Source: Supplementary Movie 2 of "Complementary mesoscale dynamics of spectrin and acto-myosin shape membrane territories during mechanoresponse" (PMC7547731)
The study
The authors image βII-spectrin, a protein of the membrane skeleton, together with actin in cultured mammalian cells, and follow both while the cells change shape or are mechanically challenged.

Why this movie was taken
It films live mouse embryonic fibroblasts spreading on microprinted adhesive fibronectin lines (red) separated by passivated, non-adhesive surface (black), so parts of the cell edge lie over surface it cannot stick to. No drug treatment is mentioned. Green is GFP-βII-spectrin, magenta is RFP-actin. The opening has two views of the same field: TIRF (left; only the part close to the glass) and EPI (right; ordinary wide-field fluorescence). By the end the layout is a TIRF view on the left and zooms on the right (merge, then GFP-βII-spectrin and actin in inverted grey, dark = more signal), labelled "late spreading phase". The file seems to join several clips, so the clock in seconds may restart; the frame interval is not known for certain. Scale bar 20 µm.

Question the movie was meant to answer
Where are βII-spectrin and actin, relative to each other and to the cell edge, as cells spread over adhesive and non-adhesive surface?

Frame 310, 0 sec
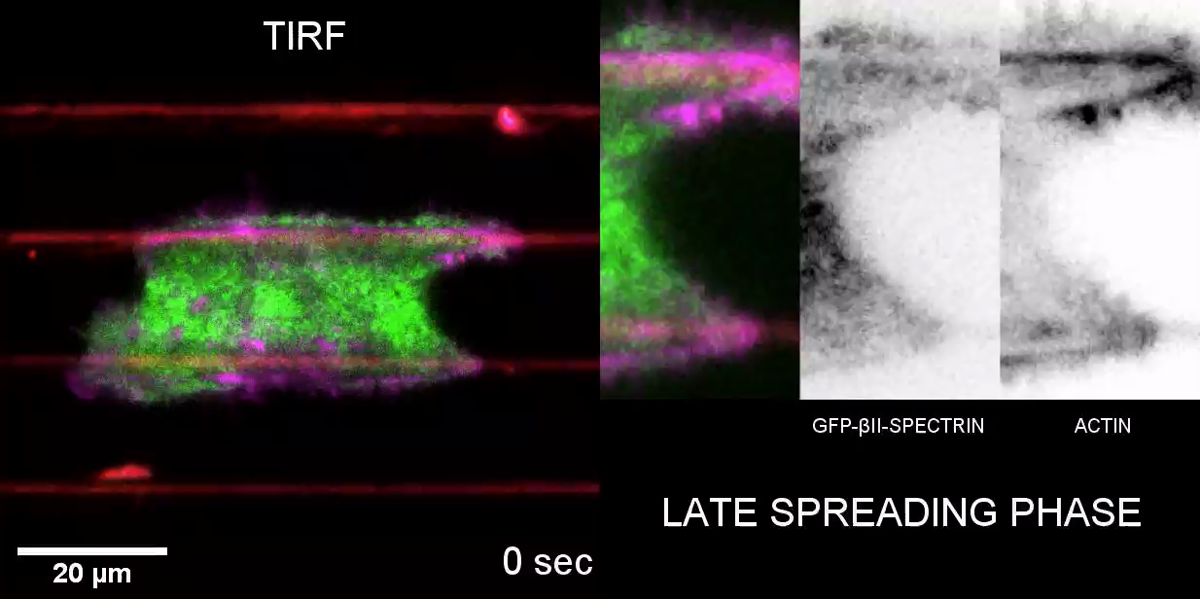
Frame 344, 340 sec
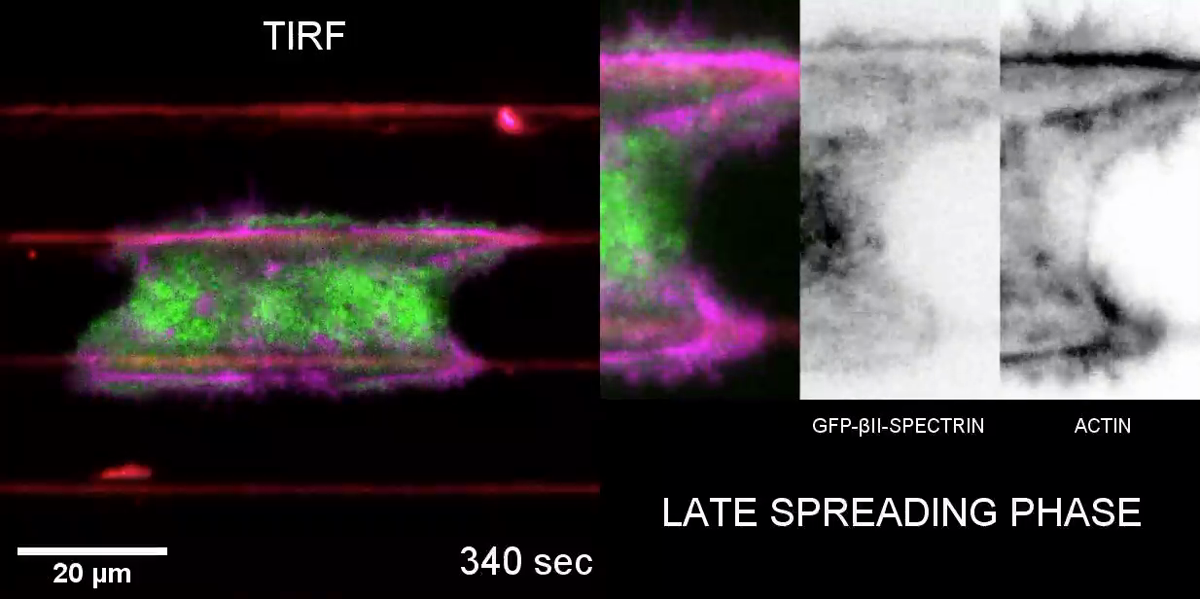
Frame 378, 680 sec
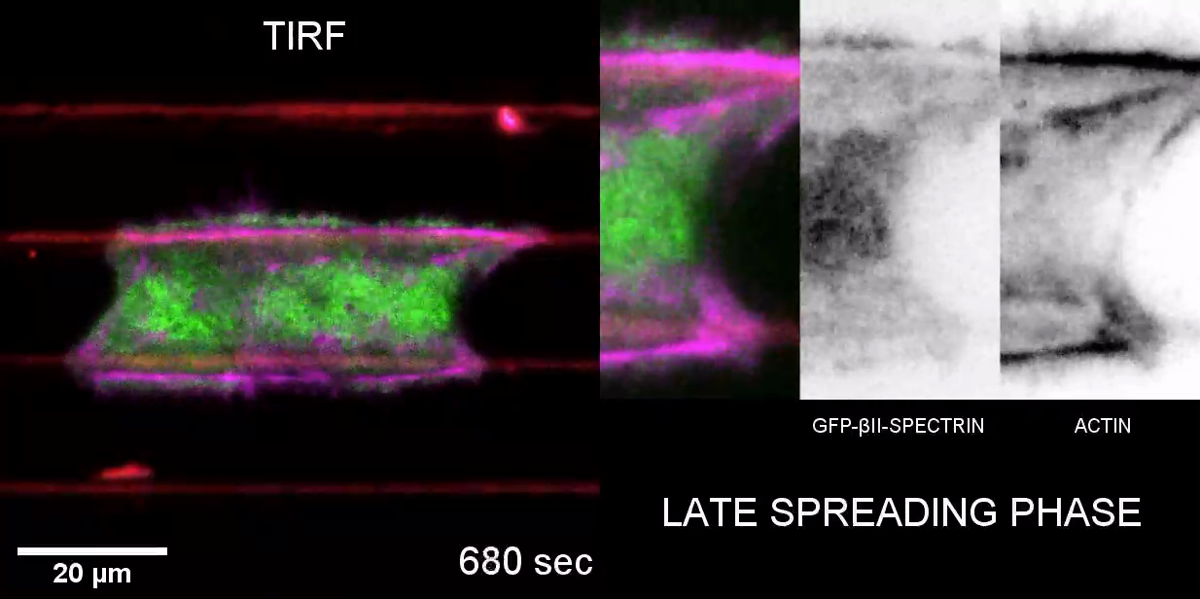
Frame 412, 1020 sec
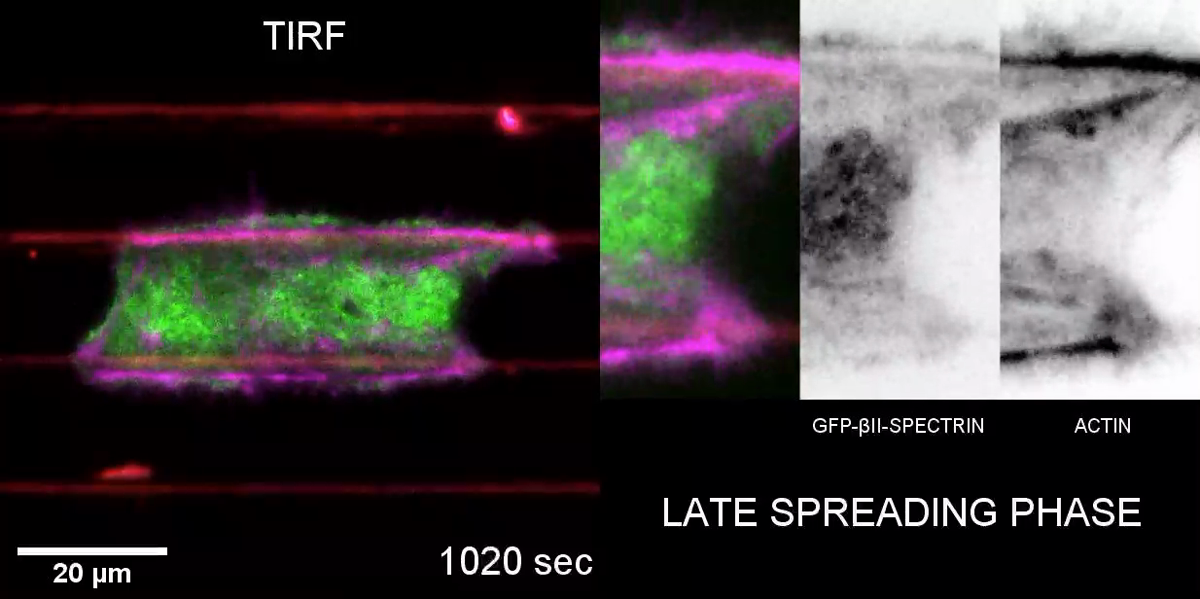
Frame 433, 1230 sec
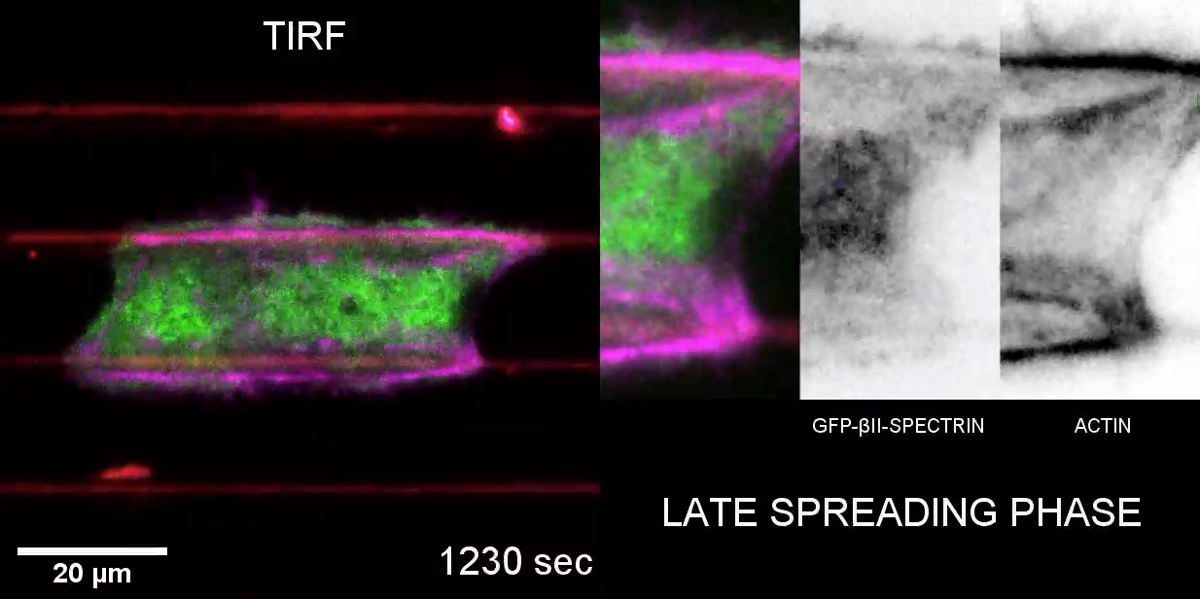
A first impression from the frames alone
A separate βII-spectrin island appears between actin bundles, ahead of the main spectrin domain. Seen: a roundish spectrin patch a few µm wide is faint at 770 s and distinct at 840 s in the wedge. It lies beyond the dense domain, separated from it by weaker cortex, and is still there at 1230 s, while the main domain advances only about 1 µm. Inference: a patch that appears away from the front is easier to explain by local assembly, or by condensation of sparse spectrin trapped between cables, than by a domain advancing as one sheet. Two bundles converging on an adhesion may define a compartment in which spectrin accumulates. Membrane settling into the TIRF zone is the main alternative.

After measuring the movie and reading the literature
One cell tip slowly gains spectrin
In one of four tips of one fibroblast, spectrin that was already present between actin bundles became about 30% denser, but nearby cortex in the same tip brightened nearly as much, so the patch need not be a separate structure.

Fibroblast cortex contains actin bundles and spectrin-rich areas that tend to exclude one another. The first reader saw a spectrin patch brighten in a cell tip, ahead of the main spectrin domain, and suggested separate assembly in a wedge between bundles.

First, what speaks against it. The decisive tests, a membrane dye, bleaching or photoconversion, cannot be run on this file. The test that could be run went against a wedge-specific event: from frames 358-377 to 416-433 the patch gained 29% and the adjoining tip cortex 26%, with their ratio constant at 1.29-1.32. Only one of four tips of one cell shows the change, and none of three other movies repeats it.

The patch itself is real. Its grey value rises from 83 at 600 s to 107 at 1200 s, while cortex farther back along the line stays at 84-91. It stands out from the main domain across a dim gap lying over an oblique actin bundle, and part of that contrast comes from the gap dimming. But spectrin was in that corner from the start, with a comparable local peak in the first frames. The increase is better fitted by a ramp than a step, and the bright area later grows to about 10 µm² and reaches the free edge. 'Appears' and 'island' are therefore too strong.

Does actin leaving the area cause the rise? An overall correlation of -0.77 looked persuasive, but it largely reflects slow trends and an actin pulse near frame 350. Detrended over frames 355-400 it is about zero, and after frame 400 it is weakly positive. In Movie 1, spectrin streaks rise after an actin-rich protrusion passes, but the signals follow with a delay and are not opposed (r = +0.04 and +0.50). The actin link is thus suggestive at most.

I found no net flow of spectrin into the wedge after frame 385. My preferred reading is slow densification of existing cortex in one tip, outlined by neighbouring actin bundles, at about 45%. Tip membrane settling into the TIRF zone follows at about 35%; flat or falling actin argues against it without excluding it.

The paper shows this inset in Fig. 3f without mentioning the patch. A 2024 paper already reports live spectrin clusters forming between stress fibres in these cells, though never in protrusions. Only the position near a free edge could be new, and one tip cannot establish it.

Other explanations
1. Tip membrane settling into the TIRF zone, or another tip-wide gain (about 35%). For: adjoining cortex +26% with the patch +29%, and the margin brightens too. Against: actin in the adjoining cortex stays flat (140.8 to 139.0) and falls in the patch (103.2 to 92.3), whereas settling should raise both; actin is not a membrane marker, so it is not excluded.
2. Distinct local assembly or trapping in a wedge compartment (about 8%). For: no detected flow. Against: constant patch/neighbour ratio, earlier spectrin peak at the same place, absent in 3 of 4 tips.
3. Advance of the main domain as one sheet (about 5%). For: main front moves about 1.1 µm. Against: dim saddle throughout, and the patch's left edge moves back towards the domain.
4. Compression or display artefact (about 2%) for the rise; the sharp outline at frames 391-394 may be partly codec. The rise persists without keyframes.
Remaining 5%: none of these.

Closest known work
PMC11231315 (opened; Nat Commun 2024), nearest: live TIRF of MEFs with GFP-βII-spectrin and RFP-actin shows 'formation and dissipation of GFP-βII-spectrin clusters fenced between stress fibers'. Same: proteins, cell type, imaging, spectrin clusters between actin bundles. Differs: it says clusters were 'never observed in cell protrusions'; its line-pattern data are fixed, by expansion microscopy. Left as new: at most the position, a wedge near a free edge in one tip. PMC7547731 (source, opened): complementarity and spectrin following the actin arc. PMC10328500 (not opened, abstract): myosin II and βH-spectrin competition in Drosophila wing discs; different system.

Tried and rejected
Actin withdrawal as the proven cause: my first reading relied on r = -0.77; splitting and detrending removed most of it. Circular shifts gave no r as low as -0.77, but with monotonic trends that test is weak. Wedge-specific rise: rejected as unproven, since the neighbour rises equally. Movie 1 as an anticorrelation repeat: measured, r = +0.04 and +0.50, so rejected. Translation: no significant drift after frame 385; slow flow near 1 nm/s cannot be excluded. Stage drift: the debris centroid was cut by the crop and not used. Sudden onset: a step at frame 386 fitted worse (residual 1710) than a line (1077). Chance: about 9% of boxes outside the domain rise 1.3x or more, mostly along the advancing margin, so the rise alone is not unusual. One flow script failed and was rerun.

